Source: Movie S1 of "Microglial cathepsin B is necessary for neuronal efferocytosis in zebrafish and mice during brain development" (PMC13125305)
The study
The authors reduce cathepsin B in zebrafish myeloid cells by CRISPR interference, and also use cathepsin B-deficient mice, to ask what this protease does when microglia, the brain's resident phagocytes, take up and digest dying cells.

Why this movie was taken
It is the control for a live comparison with knockdown fish (Movie S2). It shows the optic tectum of an anaesthetised zebrafish larva, 10 days post fertilization, mounted in agarose. Green is membrane-targeted GFP (Tg(mpeg1.1:EGFP-CAAX)), which marks microglia and other myeloid cells. Red is LysoTracker, a dye that labels acidified compartments. Spinning disk microscope, z-stacks of 40-60 µm taken every 4 min; how each stack was reduced to one image is not stated. The clock is HH:MM and runs from 00:00 to 00:56 (15 frames). Scale bar 5 µm. The yellow arrow is the authors' annotation.

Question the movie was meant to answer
How do the processes and membrane-bound compartments of control microglia behave over time, and does the LysoTracker signal in any compartment change or stay the same?

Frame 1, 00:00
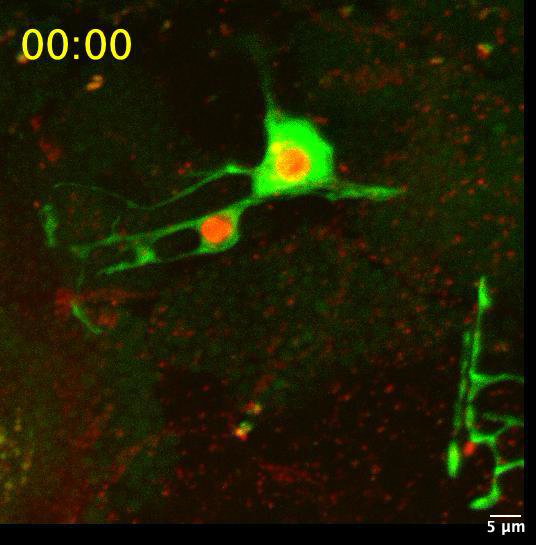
A microglial cell in the larval tectum is holding two large acidic compartments, most likely phagosomes from earlier meals that have matured into phagolysosomes. One, about 5-6 µm wide, sits in the cell body beside a smaller GFP-bright, LysoTracker-positive spot. The other, about 5 µm wide, swells the base of a long process and is closely wrapped by EGFP-CAAX membrane. Compartments this size could each hold the remains of a dying cell, though no marker here identifies the cargo or shows its uptake.

Microglia survey the brain with motile processes, engulf dying neurons and carry them toward the soma. Known work shows that the proton pump V-ATPase and fusion with lysosomes acidify the phagosome, letting proteases such as cathepsin B work; the compartment then shrinks or fragments as its contents are recycled. LysoTracker reports acidity, not proteolysis itself.

The cell is branched, with several thin processes reaching out mostly to one side, and a second cell extends branches in from the edge of the field. Small acidic puncta outside the GFP probably belong to neurons and other cells. This control sets the normal pace: whether processes move, and whether compartments travel, fuse, shrink, or gain or lose acidity.

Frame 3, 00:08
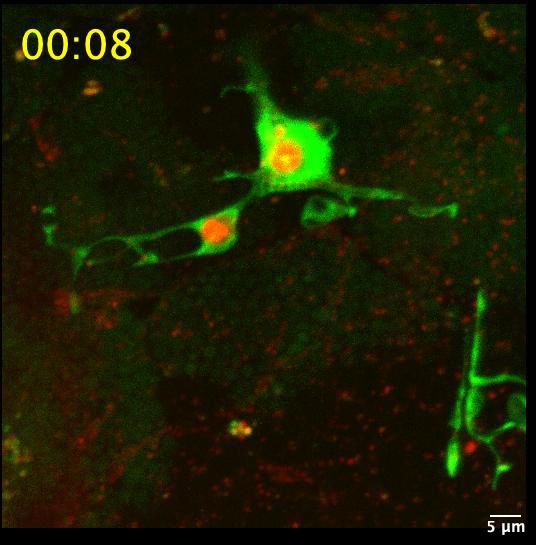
The microglia remodel their branches within minutes while the two large phagolysosomes stay put, so surveillance and digestion run on different timescales here. The long thin process on the cell's main branching side, about 30 µm at the start, is down to a stub of roughly 6 µm. Most of that loss came in the first 4 minutes, although part of it may have left the imaged depth. A side branch off the upper process appeared by 00:04 and had mostly withdrawn by 00:08, while the opposite process reached some 8-9 µm farther. Fast actin turnover and membrane redistribution probably drive this.

A cup-like ending now lies beneath the soma, and a small loop rises from its shoulder. Their dark, LysoTracker-negative centres could be early phagocytic cups or simply curled sampling tips; no captured cargo is visible.

The process compartment keeps its size, position and strong LysoTracker signal, so it remains acidic. The soma compartment also persists. Its small neighbour is now more distinct, with more LysoTracker relative to GFP, perhaps through acidification or a focus shift.

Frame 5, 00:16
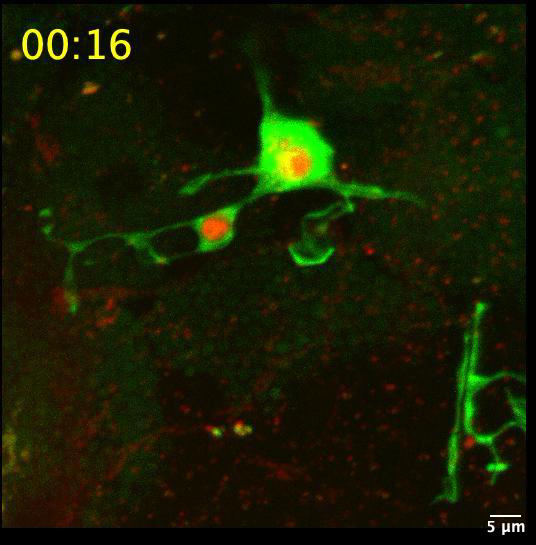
The microglia keep probing new tissue while digestion stays local. The withdrawn process on the main branching side grows back from about 6 to 13 µm with a widened tip, nearly all after 00:12. In those same 4 minutes the opposite process loses about 5 µm. The second cell also extends its lower tip by some 4 µm, probably by local actin assembly.

The ending beneath the soma flattens into a narrow loop by 00:12, then reaches outward and spreads into a curved cup about 7 µm wide. The shoulder loop is gone by 00:12, leaving no visible new acidic vesicle. Both changes favour sampling over completed uptake, though the new cup could still be a phagocytic attempt.

The process compartment remains strongly acidic. The soma compartment keeps a LysoTracker width of about 6 µm throughout. By 00:16 GFP-rich material overlaps one side of it, so membrane or cytoplasm probably lies across it in depth; the acidic compartment itself has not shrunk. Its small neighbour resolves into at least two acidic spots beside the compartment, likely late endosomes or lysosomes, with no fusion seen.

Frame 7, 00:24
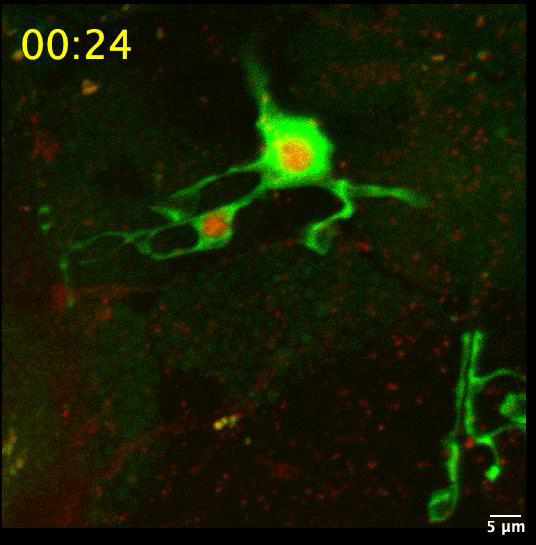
The microglia keep sampling the tissue with cup-shaped tips that form and collapse within minutes. The cup beneath the soma has withdrawn to a thickened stub with a fine point by 00:20, leaving no visible acidic vesicle, then regrows as a smaller hook by 00:24. This favours sampling or an abandoned phagocytic attempt over uptake. The second cell pulls its upper tip back about 5 µm, mostly by 00:20, while its lower tip opens into a LysoTracker-negative loop about 4-5 µm across. The regrowing process reaches the compartment-bearing branch by 00:20, and a faint membrane sheet still spans the gap at 00:24; a true touch and overlap in depth look alike here.

The soma compartment stays round and about 6 µm wide, with small acidic spots still hugging it, so nothing here indicates fusion. The process compartment remains acidic but narrows from about 4.0 to 3.7 µm and dims by at least a fifth by 00:24, against about a tenth for the surrounding tissue. Bleaching alone therefore probably does not explain it; early resolution, a pH rise or a focus shift could.

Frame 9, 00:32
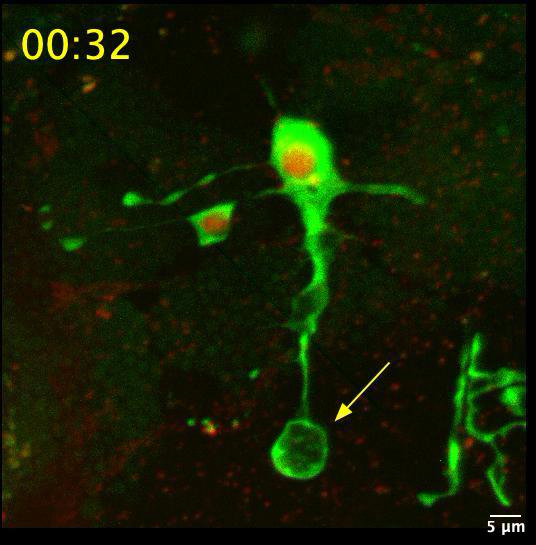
The microglial cell now commits membrane to one long phagocytic reach. The hook beneath the soma unfolds into ruffled, sheet-like membrane by 00:28, its front advancing about 15 µm, then gains another 20 µm or so by 00:32. It becomes a thick-based process ending in a rounded, EGFP-CAAX-rimmed cup or vesicle about 9 µm across (arrow). Fast actin assembly probably drives the reach. The interior is LysoTracker-negative, as expected of a nascent phagosome before acidification, but neither cargo nor sealing is shown, so an open cup remains possible.

Meanwhile, the processes on the main branching side thin and bead, perhaps supplying membrane or cytoplasm to the new one. The process compartment is still acidic, though its link to the soma is no longer visible by 00:32: too thin, out of plane, or severed. The soma compartment stays acidic. A small LysoTracker-positive spot now lies beside it, at the base of the new process; it cannot be traced to any one of the acidic spots seen there earlier. The second cell's loop collapses by 00:28 with no acidic vesicle, consistent with sampling.

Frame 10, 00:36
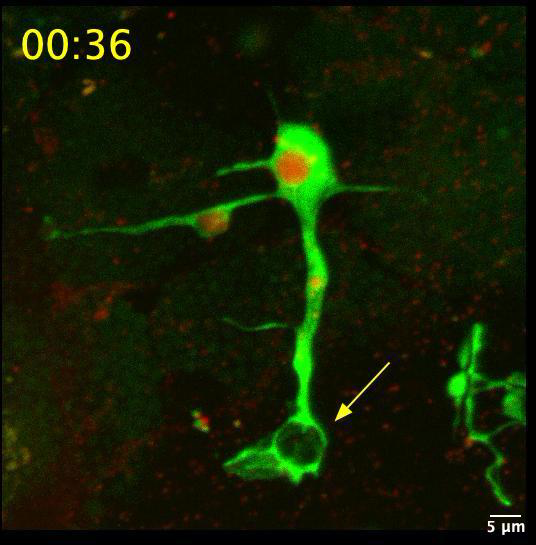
The microglial cell consolidates its reach around the new vesicle, as expected if it is holding cargo. Unlike earlier cups, which collapsed or reshaped within 4-8 minutes, this one persists at about 9 µm across with a complete EGFP-CAAX rim, while its stalk thickens from about 1 to 2-3 µm. A folded membrane sheet extends some 8 µm from its side, with short spikes at its far edge: probably actin-driven ruffling during closure or further probing.

The interior stays LysoTracker-negative, so it has not detectably acidified. Small acidic puncta now lie in the stalk, the clearest about 26 µm short of the vesicle. They may be late endosomes or lysosomes carried into the process; in other zebrafish microglia, Rab5 endosomes entered phagocytic branches while Lamp1 lysosomes stayed mostly in the soma (PMC9674339). The spot at the base of the process is gone and could be one of them, but 4-minute sampling cannot trace it.

The process compartment is visibly connected to the soma again, ruling out severing, and remains acidic. The beaded process shortens to about 9 µm and the opposite one loses about 5 µm, while the second cell withdraws its lower tip.

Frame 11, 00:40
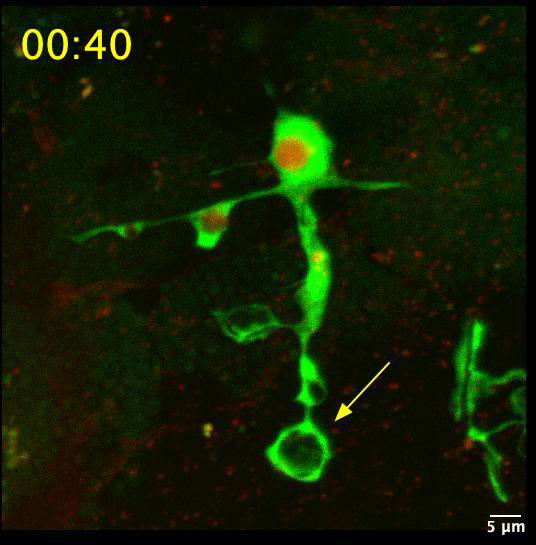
The microglial cell tidies its catch into a smoother vesicle with a brighter rim but has not begun hauling it in. The side sheet is gone and the EGFP-CAAX rim is brighter and nearly spike-free while the vesicle stays 9-10 µm across, so the sheet probably folded into the rim. This favours closure, though sealing is not shown. The interior remains LysoTracker-negative after at least 8 minutes.

The stalk redistributes its contents, pinching to just over 1 µm between a swelling some 4 µm wide and a smaller bulge holding a new LysoTracker-negative structure of about 3 µm, perhaps a macropinosome, a small phagosome or a membrane loop. The soma shifts about 2 µm away from the vesicle, widening the distance between vesicle and soma compartment by about 3 µm. The clearest acidic spot moves about 4 µm the same way as the soma and lies farther from the vesicle, so no delivery outward is seen.

Sampling continues: the stalk's thin side branch opens into a loop about 8-9 µm wide. Both old compartments stay acidic; a GFP-rich cap forms beside the process one, and a small vesicle with faint LysoTracker signal appears farther along that process.

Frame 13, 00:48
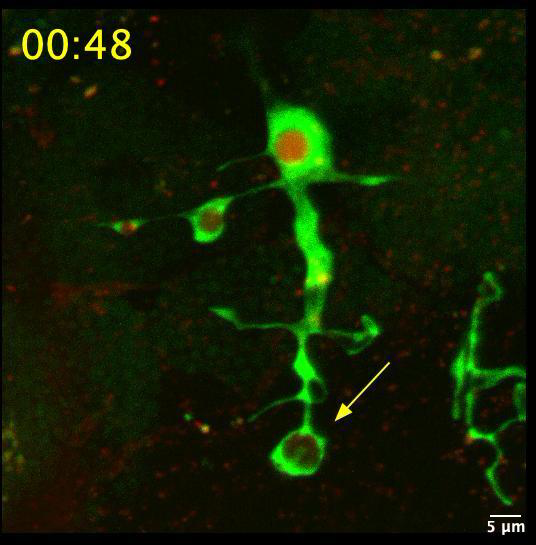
The microglial cell compacts its new phagosome, then begins acidifying it out at the end of the process, before hauling it toward the soma. Outer width falls from about 9.3 to 8.5 µm and the lumen from 6.3 to 5.3 µm by 00:44, with the interior still LysoTracker-negative; membrane retrieval or fluid loss could cause this, as could rotation. By 00:48 the interior is weakly and diffusely positive, 12-16 minutes after the cup or vesicle appeared. Holding protons strongly favours a sealed compartment. V-ATPase is the likely driver, brought by endosomes or lysosomes.

The clearest acidic spot in the stalk moves about 3 µm outward by 00:44, then stays in the swelling. A fainter one lies near the branch point at 00:48, still about 20 µm from the phagosome, so lysosome delivery is possible but not seen. The distal vesicle in the other process also gains LysoTracker signal.

Sampling continues: the broad loop collapses by 00:44, leaving no visible acidic vesicle. A lower branch encircles bright extracellular material, then retracts by 00:48 without clearly carrying it off, while a new branch reaches out opposite the collapsed loop. The second cell extends its upper tip into a loop by 00:48.

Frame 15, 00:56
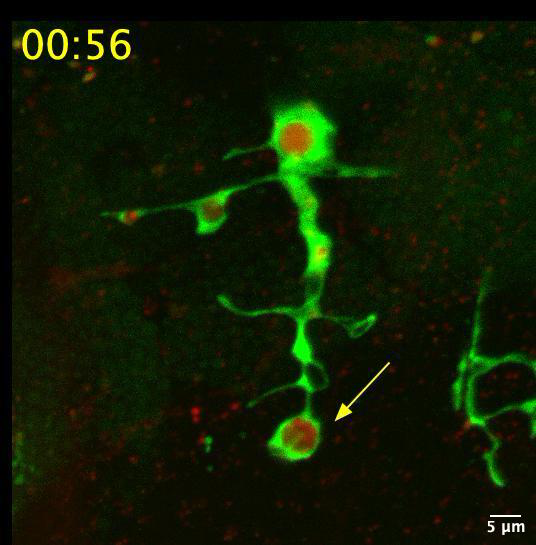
The microglial cell continues acidifying its new phagosome at the end of the process, so maturation here does not require prior delivery to the soma. LysoTracker signal above background rises about 2.5-fold by 00:52 and another 1.5-fold by 00:56, while the soma compartment's signal ends near its 00:48 level, making a general dye or focus change unlikely. Continued V-ATPase activity and fusion with endosomes or lysosomes probably drive this. The lumen stays about 5 µm wide and the phagosome comes only about 1 µm closer to the soma compartment, so neither digestion nor clear retrieval is shown.

The small LysoTracker-negative structure beside the stalk still hasn't acidified and now looks like a thin membrane loop. The swelling's acidic spot ends about 2 µm nearer the soma, so it was not delivered to the phagosome.

The two old phagolysosomes and the distal vesicle remain acidic, with the process one now dimmer than the new phagosome; their displaced outlines at 00:52 probably reflect movement during acquisition. Sampling continues: one branch tip resolves into a narrow loop, while the second cell's upper loop collapses by 00:52.

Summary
Microglia sample brain tissue with motile processes, engulf material, and acidify the phagosome so that lysosomal proteases can work. In this control cell, branches and cup-like tips formed and collapsed within minutes from 00:00 to 00:24, leaving no visible new acidic vesicle. Two phagolysosomes about 5-6 µm wide, already acidic at 00:00, stayed in the soma and in one process.

From 00:28 to 00:32 the cell extended a long process ending in an EGFP-CAAX-rimmed cup or vesicle about 9 µm across. It persisted, and by 00:40 had a smoother, brighter rim, favouring closure. It then narrowed to about 7.5 µm, with its lumen going from about 6.5 to 5 µm, mostly between 00:40 and 00:48. Its interior was LysoTracker-negative through 00:44, weakly positive at 00:48 and stronger at 00:52 and 00:56, probably through V-ATPase activity and fusion with endosomes or lysosomes. The phagosome acidified about 48 µm from the soma compartment, without net retrieval. No digestion was shown. Sampling continued elsewhere on the cell and in its neighbour.

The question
The movie answers this clearly for these cells. Processes extend, retract and form loops within 4-8 minutes (00:00-00:28), while large compartments last much longer. LysoTracker signal does change: the arrowed phagosome goes from negative (00:32-00:44) to positive (00:48-00:56). The distal vesicle in the other process also gains signal between 00:40 and 00:56. Both old compartments remain acidic. The process one narrows from nearly 5 to under 4 µm by 00:20; from 00:32 to 00:56 it loses about half its signal while the soma one loses under a fifth. Uniform bleaching does not explain that difference, so its pH may be rising or its contents thinning, though depth could contribute.

It answers only partly how compartments are processed, because cargo, sealing and proteolysis are unmarked. One cell and one clear acidification of a newly formed phagosome cannot set a typical rate or show what cathepsin B does.

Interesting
First, the phagosome acidifies at the process tip. In other zebrafish microglia, phagosomes formed at branch tips were carried to the soma and met Lamp1 lysosomes only there, while Rab5 endosomes fused with them in the branch (PMC9674339). Endosomes could thus begin acidification here, or lysosomes may enter processes in these older larvae. I am confident of the location, but not of the source: the clearest acidic spot in the stalk shows no net approach. Faster imaging with tagged Rab5, Lamp1 and V-ATPase and an apoptotic-cell reporter would test it.

Second, other branches thin or shorten as the long reach forms (00:28-00:40). The cell may have a limited membrane or cytoplasm budget, so that eating restricts surveillance. Confidence is low, since branches also retract without a reach and may leave the imaged depth. Whole-cell volume tracking across many uptakes, or laser-killing one neuron to trigger a reach, would test it.

Third, a small vesicle appears beyond the old process phagolysosome at 00:40 and gains LysoTracker signal as that compartment dims. It could be a fragment of the old compartment or separate uptake. Confidence is low, because no budding is seen. Photoconverting a membrane marker on the old compartment would distinguish these.

